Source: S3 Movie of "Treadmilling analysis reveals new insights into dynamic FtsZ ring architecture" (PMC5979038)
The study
The authors work without cells. They put purified bacterial division protein FtsZ on flat supported bilayers made of E. coli polar lipids and test how it assembles there without its natural membrane anchors. The protein is FtsZ-YFP-mts, in which YFP and a membrane-targeting sequence at the C-terminal end let FtsZ bind the membrane directly.

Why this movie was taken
It is a close-up of individual filaments (each thought to consist of several protofilaments) at an early stage, before stable larger structures are present. Assembly was started with GTP and Mg2+ (4 mM and 5 mM in this set of experiments; protein probably 0.5 µM). Single panel, TIRF microscopy, YFP channel shown in grey: bright means more FtsZ at the membrane, black means little or none. The matching figure panel used images every 2 s; whether the movie keeps every frame is not stated. No clock or scale bar is visible in the first and last frames, and the crop's scale is unsure.

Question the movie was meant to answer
What do individual filaments on the membrane do over time, in position, length and shape, and how does each end behave?

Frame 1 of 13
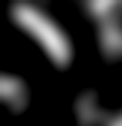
FtsZ, the bacterial relative of tubulin, binds GTP and joins head to tail into polar protofilaments; each new contact completes a GTPase site, and subunits left holding GDP detach more readily. In cells FtsA and ZipA tether these filaments to the membrane. Here the mts replaces them, so each FtsZ-YFP-mts subunit can hold itself on the E. coli lipid bilayer, and no other division protein is present to impose order or direction. TIRF reports mainly the membrane-bound protein.

At this early stage FtsZ has already assembled into separate filaments with largely bare membrane between them. One complete filament lies in view, gently bowed, with two free ends; several dimmer neighbours, some cut off by the crop, surround it. The bow fits the intrinsic curvature known for FtsZ filaments. The greater brightness of the central filament probably means more protofilaments side by side, but its apparent width is set by optical blur, so they cannot be counted.

A single frame cannot tell which end is which. The movie will test whether the two ends behave differently: growth at one and loss at the other would be treadmilling, whereas a filament sliding or diffusing whole would shift both ends without exchanging subunits at its tips.

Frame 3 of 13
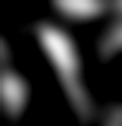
FtsZ is being lost from one end of the central filament and is appearing beyond the other, the first sign here of treadmilling. The upper end retreats along the filament's own path, mostly in the first step, leaving only a faint trace behind it. In that same step a long dim extension appears ahead of the opposite end; the second step adds little length. The dense body first moves forward about as far as its rear retreats, then shortens to about three-quarters of its starting length. With every subunit labelled, a filament sliding along its own axis would make that first shift look the same as exchange at the tips, so it cannot separate them.

Probably GDP-bound subunits leave the upper end while FtsZ-GTP joins the other, making these the provisional minus and plus ends. The dimmer new segment holds less FtsZ, perhaps because fewer protofilaments have reached that far.

A dim neighbour already lay in the extension's path, so end-to-end joining could supply part of this length. The extension also runs straighter than the original bow, which fits either joining or flexible new growth. Two steps cannot settle this; continued loss and advance in the same directions would.

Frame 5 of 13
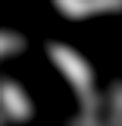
FtsZ keeps leaving the upper end of the central filament while the denser polymer advances toward the other, continuing the treadmilling-like pattern in the same direction. The ends are not in step: bright FtsZ first extends into the dim segment while the upper end barely moves, then that end retreats sharply. The dense part therefore lengthens a little and then shortens by about a fifth, which is hard to explain by a rigid filament sliding. FtsZ-GTP is probably joining at the front, with more protofilaments filling in along the thin lead segment, while GDP-bound subunits detach behind.

In the second step the bright middle itself moves forward and tilts, and the filament's total signal falls by about a fifth, so loss now outruns gain. Some drift of the loosely anchored polymer is likely as well, because the dense body shifts slightly sideways off its own axis. The thin segment has regained a bend, suggesting a flexible filament that can return to its curved form. Its leading end runs into dim FtsZ at the crop's edge, so neither tip growth nor end-to-end joking can be resolved there.

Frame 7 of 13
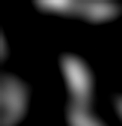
FtsZ continues to leave the upper end of the central filament, while the dense body gains little ground ahead, so over this interval loss exceeds dense growth. The upper end retreats in both steps, but the brightest part first swings sideways, then moves forward only modestly, leaving the body shorter, dimmer and more steeply oriented. Its turning suggests that the mts anchors allow the polymer to pivot and drift in the fluid bilayer.

Ahead of a persistent dim waist, FtsZ becomes denser near the crop's edge, mainly in the second step. This could be renewed growth at the provisional plus end, but the waist also fits two filaments touching or joined end to end. It weakens the earlier idea of protofilaments steadily filling in the lead segment.

Neighbours also lose or redistribute FtsZ: the lower-left one dims and the side ones withdraw, while those above stay bright, making uniform photobleaching unlikely. Turnover or movement out of the crop could explain this.

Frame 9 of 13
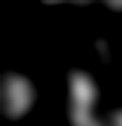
FtsZ loss at the central filament's upper end resumes after a pause. That end first hardly moves while the body tilts, dims to its lowest so far, and its link to the segment ahead fades almost to a gap. It then retreats sharply as the core moves forward and brightens, the body swings nearly upright and the link refills. This again fits stochastic loss of GDP-bound subunits behind, but the core's shift means drift of the loosely anchored polymer probably contributes.

The near-break strengthens the view that the body and the segment ahead are two filaments meeting end to end, so part of the earlier "extension" was probably a neighbour rather than plus-end growth. The refilled link could be new FtsZ-GTP addition, reannealing, or simple overlap below optical resolution. A dim side arm also projects from the body in the first step and is gone in the second, probably a small filament that touched and left.

FtsZ at the lower left first lies in two touching pieces, then forms one compact body with little change in total signal, so it is mainly rearranging. The filaments above dim and withdraw. A faint short patch upper right may be a new or passing filament; one frame cannot decide.

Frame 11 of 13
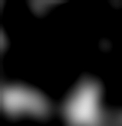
FtsZ piles up at the front of the central filament while its rear stays thin. The upper end retreats only slightly and tapers to a dim tip, whereas the densest part moves well forward and brightens. The front also widens by more than half, into a wedge. Growth at a tip would lengthen a filament rather than broaden its side, so much of this gain is probably other FtsZ joining or lying over it.

The waist has filled, and the body and the segment ahead now form one continuous, brighter filament; they may have annealed or come to lie side by side. A neighbour at the lower right brightens and touches this front in the first step, then fades as the front gains most, so it may be part of the supply. Subunit addition may contribute, but the mismatch between rear and dense core no longer tests sliding, because the core may belong to more than one filament. The front lies beyond the crop, so plus-end growth itself is not seen. The filament also tilts the opposite way.

The lower-left neighbour first broadens, then becomes a brighter, bowed filament lying crosswise, nearly touching the central one; pivoting plus FtsZ addition could explain this. The faint upper-right patch first enlarges, then shrinks almost to nothing, so it was probably a short-lived or departing oligomer.

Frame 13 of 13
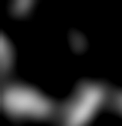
FtsZ loss at the central filament's upper end has almost stalled, with very little net retreat over both steps. Its dense part becomes narrower, dimmer and more even along its length, mainly because the crowded front loses FtsZ in the second step. The pile-up at the front was therefore at least partly temporary, as expected if overlapping filaments had separated or realigned.

Neighbouring filaments are meeting. The left one swings into view with a free end, then turns toward the lower-left filament, whose dim link to the central one strengthens. A filament at the lower right touches the central one in the first step, and another approaches from the right in the second. Whether these contacts are bonds or optical overlap is unresolved. The faint patch changes position widely, suggesting a mobile oligomer or successive arrivals rather than simple departure.

Across the movie the dense body has moved by slightly more than its own starting length, in one general direction while its neighbours moved differently. That persistence, with steady loss at one end and early advance at the other, favours treadmilling without FtsA or ZipA over random diffusion or stage drift. Drift and pivoting contribute, and because the front left the crop, sustained plus-end growth remains inferred.

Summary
FtsZ-YFP-mts uses GTP to form polar filaments and holds itself on the bilayer, without FtsA or ZipA. No clock is shown; if every 2-s image was kept, frames 1–13 span about 24 s.

At frame 1 (0 s), a bowed filament lies with both ends free. By frame 3 (about 4 s), FtsZ is leaving its upper end while dim FtsZ appears beyond the other, partly perhaps a neighbour. The upper end retreats in uneven steps through frames 5–9 (8–16 s), and the dense body moves forward and turns. The body thins from the segment ahead, nearly separates at frame 8, then reconnects. At frame 11 (about 20 s), the front is dense and broad, probably with other FtsZ merged into it; by frame 13 it is narrower and more even, and dim links join it to neighbours.

Probably FtsZ-GTP joins at the front and GDP-bound FtsZ leaves behind, while weak lipid anchoring allows drift and turning. Nucleotide state is not seen. In the paper's companion movies S4 and S5, FtsZ lacking GTPase activity rearranges far less, which fits a need for hydrolysis.

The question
Partly answered. The central filament shifts persistently in one general direction, by slightly more than its starting length: its trailing end retreats through frame 9 and then almost stalls, while FtsZ extends ahead in frames 1–5. Directed travel with ends that move out of step in frames 3–5 favours treadmilling over diffusion or rigid sliding. Because all FtsZ is labelled, sliding along the axis is not excluded, and some drift probably contributes. The density change at frame 11 is not a test, because filaments were probably merging there.

The filament begins bowed, straightens, bends and reverses its tilt. Its dense part falls to about half its starting length by frame 7, but full length cannot be followed because the front meets other FtsZ and leaves the crop. Sustained plus-end growth, subunit exchange and protofilament number are not shown directly.

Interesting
1. The central filament's heading turns overall clockwise as viewed, by about 40° through frame 9, with wobble, and further later when merging blurs it; I earlier called this pivoting. With FtsA as anchor, single filaments at low FtsZ density also treadmill on curved paths heavily biased clockwise [PMC10709145]. Intrinsic curvature plus polarity could thus steer filaments along an arc and build rotating rings, here without FtsA. Confidence is moderate for one filament. Track many isolated filaments with known viewing orientation, and compare GTPase-deficient FtsZ.

2. The leading edge of FtsZ along the upper border shifts leftward in frames 1–7, while the central filament advances differently; afterwards it fragments and fades, so it cannot be followed further. If it was one filament, each follows its own polarity, and stage drift or uniform flow cannot explain both. Confidence is low to moderate, as the crop hides its ends. Use a wider field with membrane-bound fiducials, and bleach a mark: it should stay put in treadmilling but travel in sliding.

3. Filaments nearly separate and reconnect (frames 7–11), then form dim links with neighbours (frame 13). AFM has seen FtsZ filaments fragment and anneal, apparently within seconds [PMC7914567]. Annealing could build larger structures faster than subunit addition alone. Confidence is low, because optical overlap looks alike. Mix two differently labelled preassembled filament populations, or use high-speed AFM.

